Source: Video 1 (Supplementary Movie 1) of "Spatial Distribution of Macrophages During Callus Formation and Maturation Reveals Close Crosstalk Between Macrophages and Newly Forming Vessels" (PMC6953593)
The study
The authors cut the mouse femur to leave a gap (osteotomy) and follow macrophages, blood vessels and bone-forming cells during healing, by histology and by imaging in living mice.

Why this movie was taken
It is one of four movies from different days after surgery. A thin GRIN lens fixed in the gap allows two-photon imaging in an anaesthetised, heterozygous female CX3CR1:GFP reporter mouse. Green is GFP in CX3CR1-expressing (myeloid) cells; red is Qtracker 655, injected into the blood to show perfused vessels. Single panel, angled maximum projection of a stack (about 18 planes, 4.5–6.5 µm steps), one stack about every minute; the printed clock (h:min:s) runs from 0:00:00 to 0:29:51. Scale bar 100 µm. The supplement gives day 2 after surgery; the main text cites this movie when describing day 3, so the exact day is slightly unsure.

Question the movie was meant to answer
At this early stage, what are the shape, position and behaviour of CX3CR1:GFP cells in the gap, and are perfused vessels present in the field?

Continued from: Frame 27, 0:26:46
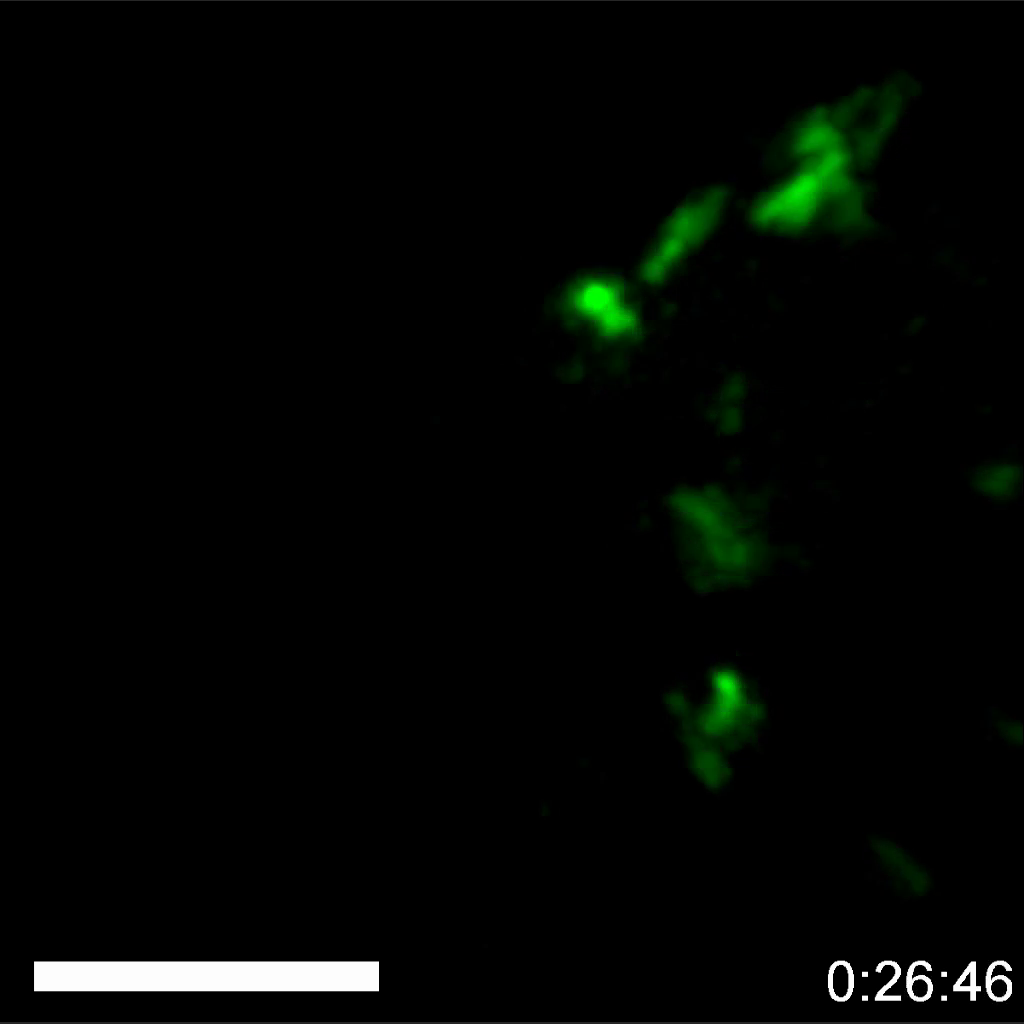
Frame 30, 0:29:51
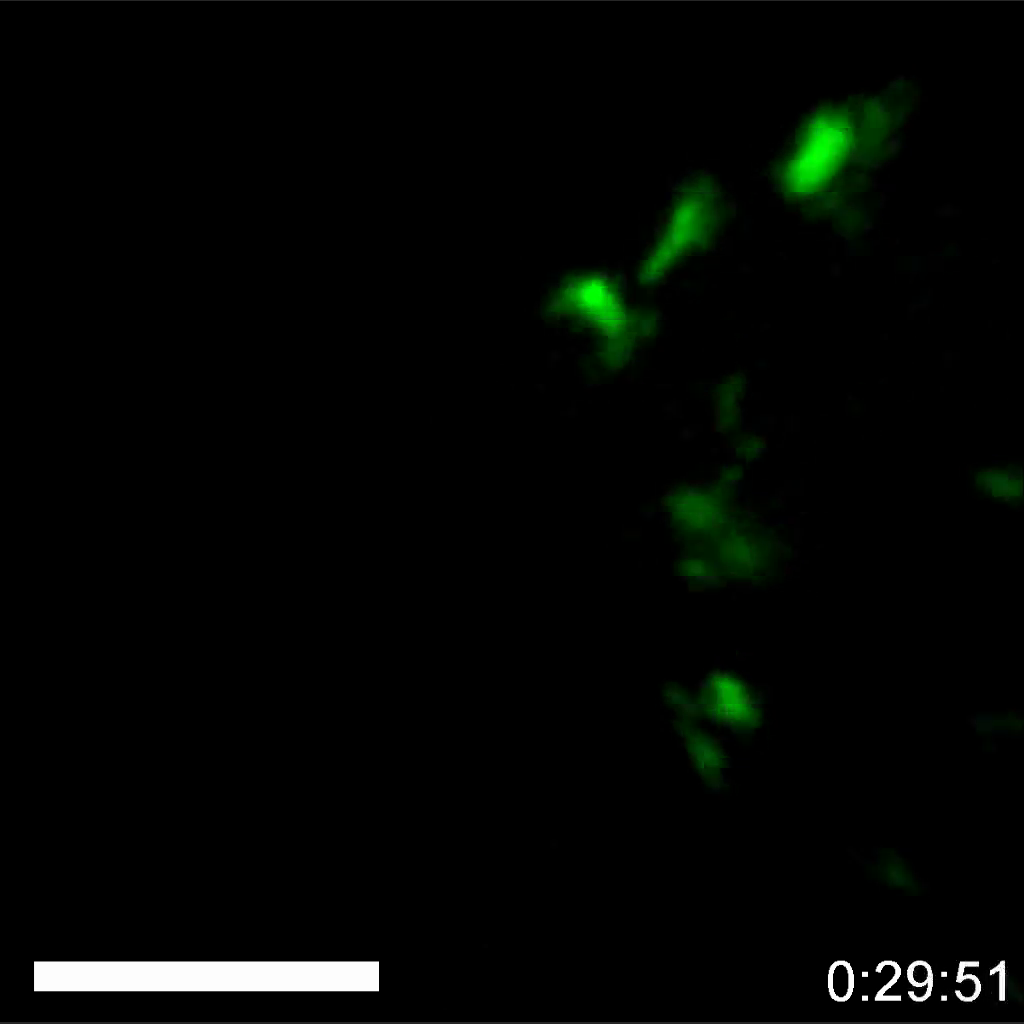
The advancing GFP-positive cell reverses, so its run toward the pair was a reversible excursion. Its extended band collapses within a minute into a compact, bright body whose brightest part lies about 13 µm back toward the slender body, then roughly holds that position, and the gap to the neighbour roughly doubles to about 20 µm. Rapid actomyosin contraction after loss of front adhesion would fit, though rotation or overlap could exaggerate it.

The neighbour has reversed its earlier teardrop: its far end broadens while the end near its partner thins to a tail that still holds its place, as if anchored there. The brightest cell keeps its core in place and builds up a process opposite the knob, probing on two sides. The second bright body compacts and separates from the slender cell, so that meeting was brief.

Over thirty minutes, these cells mostly probe and reshape, yet the edge cell makes a long run and the close pair slowly creeps apart, its brightest member edging about 20 µm toward the cell-poor region without populating it. No Qtracker-filled vessel appeared, consistent with an unperfused field, though deeper vessels cannot be excluded.

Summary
In early bone healing, myeloid cells enter the unperfused clot, where macrophages are known to clear debris and prepare for vessel ingrowth. Here, CX3CR1:GFP cells continually remodelled their outlines, probably through actin protrusion and actomyosin contraction. From 0:00 to 0:08 most probed locally; around 0:12 the brightest cell stretched towards the cell-poor region. The edge cell travelled furthest. From about 0:06 to 0:12 it spread towards the large cell and withdrew its trailing side; by 0:15:27 it had crawled inward at roughly 7 µm/min, and by 0:18:32 it had turned along the large cell's flank. That is roughly 40 µm in fourteen minutes, if it was one cell throughout. It was lost within the large cluster at about 0:20:35. A body from that cluster advanced until about 0:27, then recoiled by 0:29:51.

The close pair crept slowly apart. The brightest cell moved about 20 µm towards the cell-poor region, about 0.7 µm/min, while its neighbour moved away, roughly doubling the distance between their centres from 15 to 32 µm. A dim, broad cell nearby stayed within about 3 µm, so drift alone cannot explain this. No Qtracker-filled vessel appeared, and no cell penetrated far into the empty region.

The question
The movie answers partly. GFP cells appear compact, lobed or elongated, and individual cells switch between these forms (0:00:00, 0:15:27, 0:29:51). Elongation needs care: slender bodies tend to point away from the field centre, here and in the day-3 movie, so depth blur in the angled projection probably lengthens them. The cells remain on one side of the field and mainly probe, with slow creeping and brief faster runs (about 0:13–0:15 and 0:23–0:26). No perfused vessel is visible in any frame, so this imaged volume shows no sign of perfusion. No labelled vessel confirms that Qtracker was detectable here. In the day-3 and day-4 movies it is detectable, with clear vessels on day 4, but it fades within the hour; unperfused sprouts would be invisible. The projection hides depth, the empty side may be poorly imaged, GFP cannot separate monocytes from macrophages, and the day is uncertain.

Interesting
1. The close pair separates in opposite directions. This could be contact repulsion, known in fly haemocytes [PMC4398973], or chance; the separation is fairly certain, its cause is not. Tracking many encounters in three dimensions against randomised tracks, with a membrane label, would test it.

2. Motility does not follow brightness or compactness. The second compact bright body stays within about 2 µm for its first fifteen minutes while the dim slender cell beside it shifts some 20 µm one way and back; the dim, broad cell stays in place throughout. The mobile and settled cells may be different types, or one type in different states; with so few cells this is a guess, and depth affects brightness. Adding a CCR2 reporter, or photoconverting blood monocytes and imaging their arrival, could distinguish them.

3. The edge cell is bright when condensed at 0:15:27, then its peak signal falls to about a third within three minutes as it spreads. Shape or depth probably alters apparent GFP, since transcription is too slow; I am moderately sure. A second, constitutive cytoplasmic fluorophore and summed three-dimensional intensity would test this: loss of both signals together would favour geometry or depth over changed Cx3cr1 expression.

